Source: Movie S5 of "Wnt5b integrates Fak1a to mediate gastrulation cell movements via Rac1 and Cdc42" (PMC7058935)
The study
The authors reduce focal adhesion kinase Fak1a in zebrafish embryos, mainly with antisense morpholinos, and examine its role in gastrulation cell movements and its relation to the signalling protein Wnt5b.

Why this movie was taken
It belongs to a set of four cell transplantation movies testing whether Fak1a acts within the moving cell or through its surroundings. This is the control combination: donor embryos were injected with 5 ng standard control morpholino plus rhodamine dextran, a fluorescent cell tracer, and their blastomeres were moved at sphere stage into an untreated, non-fluorescent host. Lateral hypoblast cells were studied during gastrulation. Single panel, greyscale epifluorescence; bright signal is rhodamine in donor cells, and host cells are unlabelled. The paper says recordings lasted 30 min; frame interval and scale are not given, and no clock or scale bar is visible. The matching figure places the animal pole at the top and the vegetal pole at the bottom.

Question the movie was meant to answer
How do control donor cells behave in an untreated host, in their shape, any protrusions and the direction of these, and their movement?

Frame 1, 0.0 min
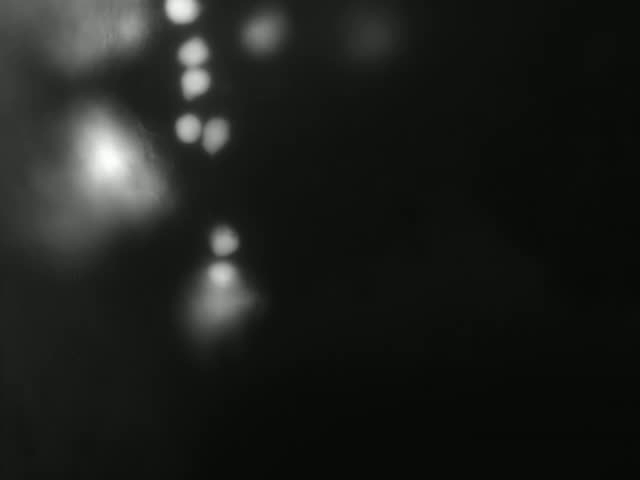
The lateral hypoblast of a zebrafish gastrula is a loose layer of mesendoderm cells lying between the overlying epiblast and the yolk. From earlier work, these cells move individually or in small groups, first largely toward the animal pole (PMC5679751) and later converging dorsally. They extend lamellipodia, filopodia and blebs (PMC2994655), and gain traction from neighbouring cells and matrix. Fak1a would be expected to couple integrin adhesion to actin turnover, while Wnt5b helps regulate polarity and movement. Here both donor and host should retain normal Fak1a, so this transplant sets the baseline for judging whether loss acts within the mover or through its surroundings.

Rhodamine dextran fills the donor cytoplasm, revealing about seven distinct donor cells dispersed singly or in close pairs among unseen host cells. Most are compact and rounded, but three taper to a short point. The third cell and the right-hand member of the pair below it point toward the vegetal side, if the figure's orientation holds; the second cell, touching the third, points the opposite way, toward the animal side. These points could be small protrusions or trailing tails; one frame cannot decide, and thin extensions carry too little dye to rule out elsewhere. The broad diffuse glows are probably donor cells or clumps outside the focal plane, so their shapes cannot be read. Movement is not yet testable.

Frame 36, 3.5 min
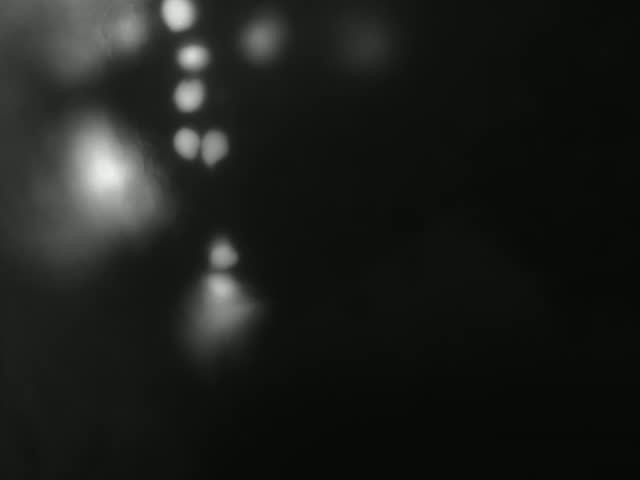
The donor cells are mostly carried together toward the vegetal side, assuming the figure's orientation, by nearly half a cell diameter. The diffuse donor fluorescence outside the focal plane shifts the same way, so much of this is probably shared displacement, from epiboly or the whole embryo shifting, rather than crawling. Unlabelled host cells and the lack of a fixed landmark leave those alternatives open.

Individual behaviour shows in the differences. The second cell moves only about a tenth of a diameter and the third about half, so these two, touching at first, part by about a third of a diameter. The second cell also lags the diffuse donors at its own level, which suggests loose adhesion and local rearrangement, though not net animalward migration. The neighbouring pair and the lowest two donors largely keep their spacing.

The second and third cells both lose their outward-facing points within about a minute: the third rounds up and the second flattens across the animal-vegetal axis. Short-lived protrusions or released contacts would explain this. The uppermost donor meanwhile narrows to a blunt vegetal taper. The right-hand member of the pair keeps its point, which could be a persistent protrusion or a tethered trailing end. No donor shows a clear long extension.

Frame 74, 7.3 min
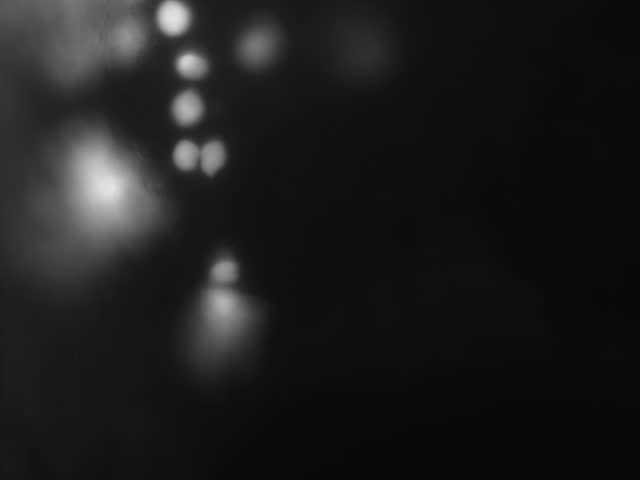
The control donors keep drifting toward the vegetal side, steadily and without bursts, and how far each one moves depends on its position. The cell nearest the animal pole shifts by about a sixth of a cell diameter, the second by about a quarter, the third and the pair by about 0.4 and the lowest two by about half. Out-of-focus donors at similar levels shift by roughly similar amounts. This gradient suggests tissue stretching along the animal-vegetal axis, probably during epiboly, although the embryo turning could mimic it. The stretch is not even: nearly half of the whole difference falls between the second and third cells, while the third cell and the pair travel as a unit. Local slippage between those two cells therefore remains likely, but no cell shows clear migration of its own.

The right-hand member of the pair keeps its short vegetal point, which sharpens and blunts slightly, while its body moves a little closer to its partner. Because the point faces along the drift, it is less likely to be a trailing tail, and a small protrusion or an attachment to an unseen neighbour fits better. The uppermost donor loses its vegetal taper and rounds up. The upper of the lowest two donors exchanges a small side corner for a flatter animal side. The others stay compact.

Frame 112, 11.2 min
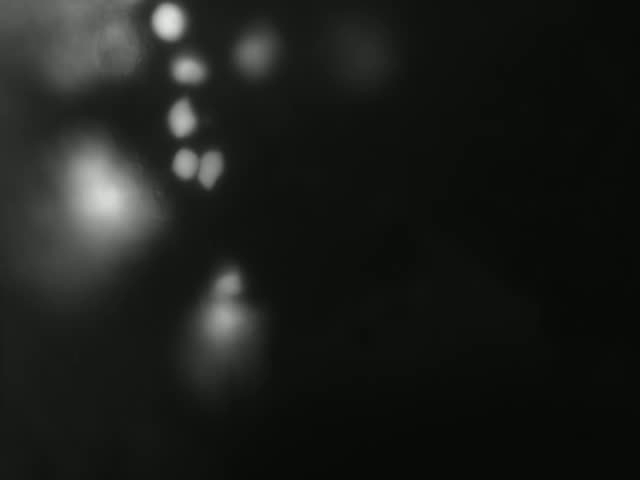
The control donors still ride the graded vegetal drift: the two nearest the animal pole shift by about a fifth of a cell diameter or less, the third cell and the pair by about a third to 0.4, and the lowest two by about half. Against this shared movement, some cells now change shape.

From about 8 min, the third cell narrows and builds a short point toward the animal pole. This could be a new protrusion, in the direction hypoblast cells are known to migrate early on. However, the cell itself moves vegetally and its distance from the second cell grows, so an adhesive contact pulled taut by tissue stretching fits equally well. The upper of the lowest two donors also appears to sharpen on its animal side, though it is starting to leave focus.

The right-hand member of the pair lengthens around its vegetal point and slides about a tenth of a diameter past its partner, suggesting a weak, remodelling contact. The points therefore face both ways along the animal-vegetal axis, and none yet accompanies clear migration.

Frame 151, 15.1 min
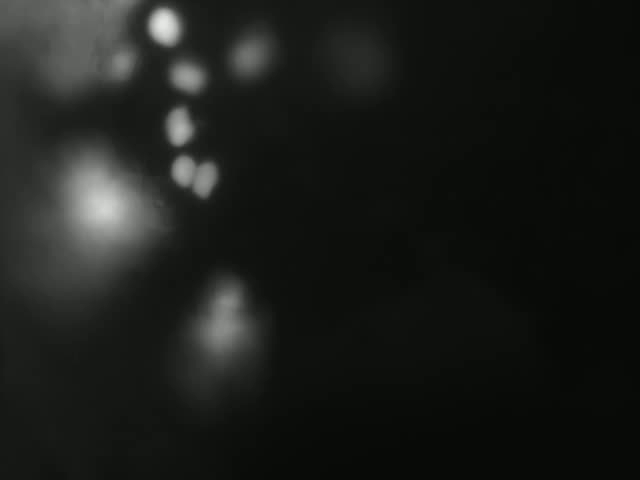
The control donors remain in the vegetal drift, but small changes in contact and shape now show against it. The right-hand member of the pair closes on its partner, slides further past it vegetally and keeps a blunt vegetal end. Their facing sides look broader and closer, consistent with a remodelling cell-cell contact, although one cell could partly overlap the other in depth.

The third cell's animalward point broadens into a blunt, slightly notched end. The gap to the second cell, which had been opening, now holds, because the two cells shift by almost the same quarter of a diameter. A pulled contact relaxing as local stretching pauses would explain the blunting, and so would a protrusion being reshaped. The cell still gains no animalward movement.

Beside the diffuse clump, the rounded donor seen earlier fades in place, while a second, compact donor becomes distinct nearly a cell diameter to its vegetal side; for about two minutes both are faintly visible. These are two cells exchanging prominence, probably through depth and focus changes, rather than one cell travelling that distance, although a division with one daughter sinking cannot be excluded. The lowest donors blur as they leave focus, so their shapes can no longer be judged.

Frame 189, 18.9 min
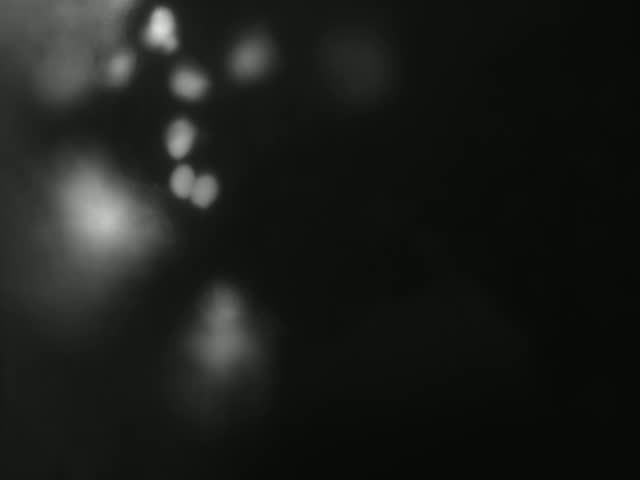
The bright donor nearest the animal pole loses its smooth oval outline and begins to look like two bodies. From about 16.5 min it tapers on its vegetal side; by 18 min its animal half narrows, and by 18.9 min a small rounded lobe projects vegetally while a softer, deeper shoulder flanks the narrow part on the opposite side. Rhodamine-filled cytoplasm entering a blunt lobe could be a bleb, in which pressure inflates membrane locally freed from the cortex; zebrafish mesendoderm cells are known to bleb (PMC2994655). But a single bleb would not explain the shoulder or the narrowing, so a second donor emerging from beneath the first, or the start of a division, fits at least as well. The cell's animal end stays in place, so this is not yet migration.

Other cells lose their projections. The third cell's notched animalward end smooths into an oval, and the right-hand member of the pair rounds off its vegetal point while still touching its partner. The long-lived point was therefore reversible. The graded vegetal drift continues, and the compact donor now distinct beside the diffuse clump keeps pace with neighbours at its level.

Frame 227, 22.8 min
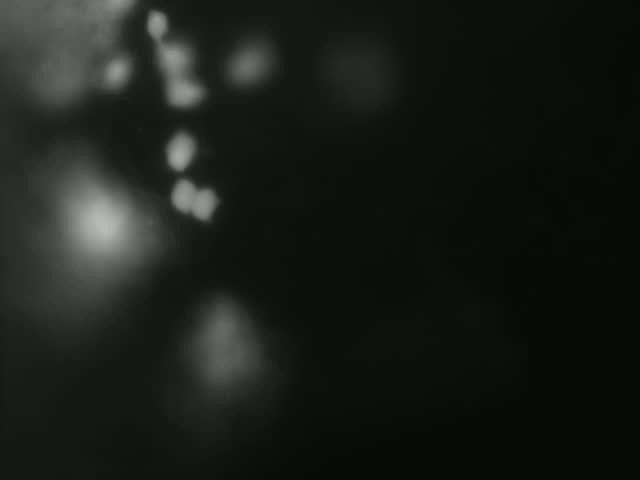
The donor nearest the animal pole resolves into two bodies: the vegetal lobe does not retract, as a bleb would, but grows to nearly cell size. By 20.2 min it is a narrow extension reaching toward the second cell; the body then fills out in a slightly different focal plane and meets or overlaps that cell, leaving a thin strand to a small, compact body that stays behind. The total rhodamine signal of the group barely changes, so both bodies were already within the bright starting cell's outline, and the small one keeps well under half of the tracer. This could be cytokinesis with a lingering bridge, but the irregular start, the unequal shares and the difference in depth also fit two overlapping donors, one crawling out while a contact between them is pulled into a tether. Without labelled nuclei I cannot decide.

The second cell flattens and develops a sideways point, perhaps responding to its new neighbour. The pair stays in contact, and by 22.8 min its right-hand member re-forms a short vegetal point and adds a second one on its outer side, so such projections recur. Graded vegetal drift continues, about 0.4 of a diameter for the third cell and the pair.

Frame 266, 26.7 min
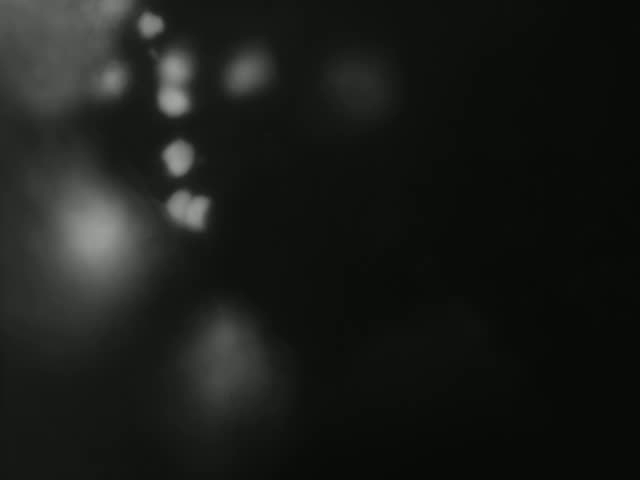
The uppermost small donor and the body below it lose their visible link, which fades within about two minutes and is almost gone by 24 min. The body shifts vegetally by about a third of a cell diameter while the small donor stays level and edges sideways, and a short strand now lies against the body without visibly reaching the small donor. The tether has probably snapped or thinned beyond detection; in the zebrafish epiblast, long bridges between sister cells do not show with rhodamine dextran (PMC3102083). The small donor also turns from oval to lobed, with two short vegetal feet, perhaps blebs or small protrusions; this fits a daughter cell after division or a cell released from a contact, so the ambiguity remains.

The second cell withdraws its sideways point and rounds up, still touching or overlapping the body, so that point was transient. The third cell turns from a smooth oval into a slightly angular shape. The pair presses closer along a broader interface: its right-hand member becomes angular, with two outer corners and a concave edge, and its partner points away on the opposite side. Small protrusions or pulls from unseen neighbours could explain this.

Vegetal drift continues but loses its grading: the third cell moves only about a fifth of a diameter, less than the second cell above it, so the gap between them stops growing. There is a slight shared sideways shift. Dorsal convergence is possible, but the dorsal side is unknown and embryo rotation would look alike.

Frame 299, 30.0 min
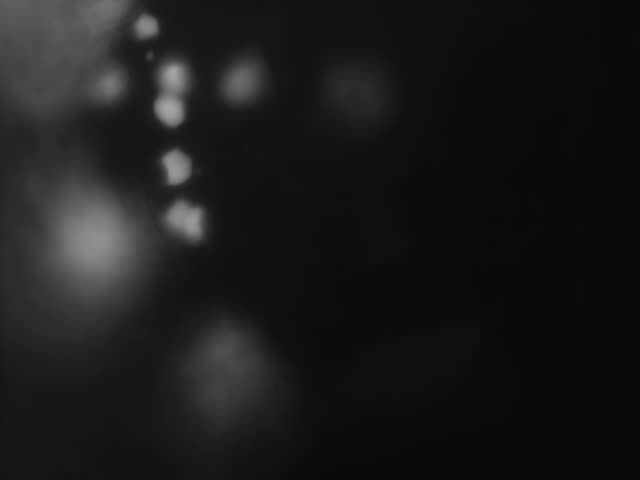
The strand beside the uppermost donors has become a small separate body. It stays nearly level with the small donor and shares its sideways shift, while the larger body moves vegetally by nearly a third of a cell diameter and pulls away. The strand therefore did not stay attached to the larger body. A midbody remnant after division or a fragment of broken tether would both fit, and a thread too thin to see may still hold it. The small donor meanwhile draws in its feet and becomes compact.

The third cell, already slightly angular, hollows along one side from about 28 min, leaving corners at either end of the concave edge. Cortical tension between two adhesive points, or an unseen host cell pressing in, could shape it this way. The pair stays in contact, and its right-hand member's outer edge becomes less concave.

Vegetal drift persists to the end but is now nearly even, about a third of a diameter for the second cell, the third cell, the pair and the diffuse donors at their side; only the small uppermost donor is left behind. Over this recording, control donors remake short projections and contacts in several directions, mostly reversibly, but none shows sustained migration clearly separable from shared tissue or embryo movement.

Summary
Lateral hypoblast cells move through a crowded embryo while adhering to neighbours and matrix and remodelling their actin cortex. Here control donors and their unlabelled host should both retain Fak1a. Throughout the 30 min, most donors drift vegetally, if the figure's orientation holds: about two cell diameters for the second and three for the third cell and the pair. The uppermost bright donor gains only about half a diameter before and after it resolves into two bodies, and its small remaining body ends about one diameter to the side of where the donor began. Out-of-focus donors drift too, so epiboly or embryo rotation probably contributes, with a shared sideways shift of roughly half a diameter or more. The drift is graded along the animal-vegetal axis until about 23 min and nearly even afterwards.

Against this drift, cells reshape. The second and third cells lose outward-facing points within about a minute. The third builds an animalward one from about 8 min and becomes hollow-sided by 30 min. The right-hand member of the pair loses and re-forms its vegetal point between 15.1 and 22.8 min, while the partners move closer. From about 16.5 to 22.8 min the uppermost bright donor resolves into two bodies, joined by a strand until their visible link fades at about 24 min. The lowest donors leave focus after about 11 min.

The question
Control donors are mostly compact ovals that extend short, usually reversible points. These face vegetally (0.0 and 7.3 min), animalward (0.0, 11.2 and 15.1 min) and sideways (22.8 min), without one lasting direction. Cells look more angular by 30.0 min. Net movement is mainly vegetal and largely shared with neighbours; none shows sustained migration of its own toward the animal pole.

The movie answers only partly. Shape changes and apparent displacement are visible, but thin protrusions may be too dim to see, some points could be pulled contacts, and no host landmark separates crawling from tissue or embryo movement. Two other transplant movies of the set (S4 and S6) show net shifts of about a cell diameter or less, so the large drift here may partly reflect stage or embryo turning. This movie alone cannot locate Fak1a's action.

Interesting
1. The uppermost donor resolves into two bodies with a strand between them (16.5–24 min), leaving a small separate piece. The group's total tracer signal is conserved and divides unequally, with the smaller body keeping well under half. This could be division with a midbody remnant, or overlapping donors at different depths separating and breaking a tether. Long sister-cell bridges known from the epiblast do not show with rhodamine dextran (PMC3102083), so the visible strand held more cytoplasm than those. I am confident of the separation, not its cause. Labelled histone and membrane, imaged confocally, would decide.

2. The pair draws together and broadens its apparent interface, while the second and third cells separate. Their centres close from about 26 to 18 in units where a cell is 28 wide. Selective cadherin adhesion could hold them together, but overlap in depth is possible; my confidence is moderate to low. Membrane and E-cadherin reporters in three dimensions would test this, followed by mosaic cadherin reduction.

3. Spacing does not grow evenly. The centres of the second and third cells go from about one to two cell diameters apart by 22.8 min, with a pause between about 11 and 15 min, then hold, while the third cell stays at roughly the same distance from the pair. This weakens simple uniform stretching and suggests local slippage or rearrangement. I am fairly sure of the spacing, unsure of the mechanism. Tracking all host nuclei with light-sheet imaging would separate individual movement from tissue strain.

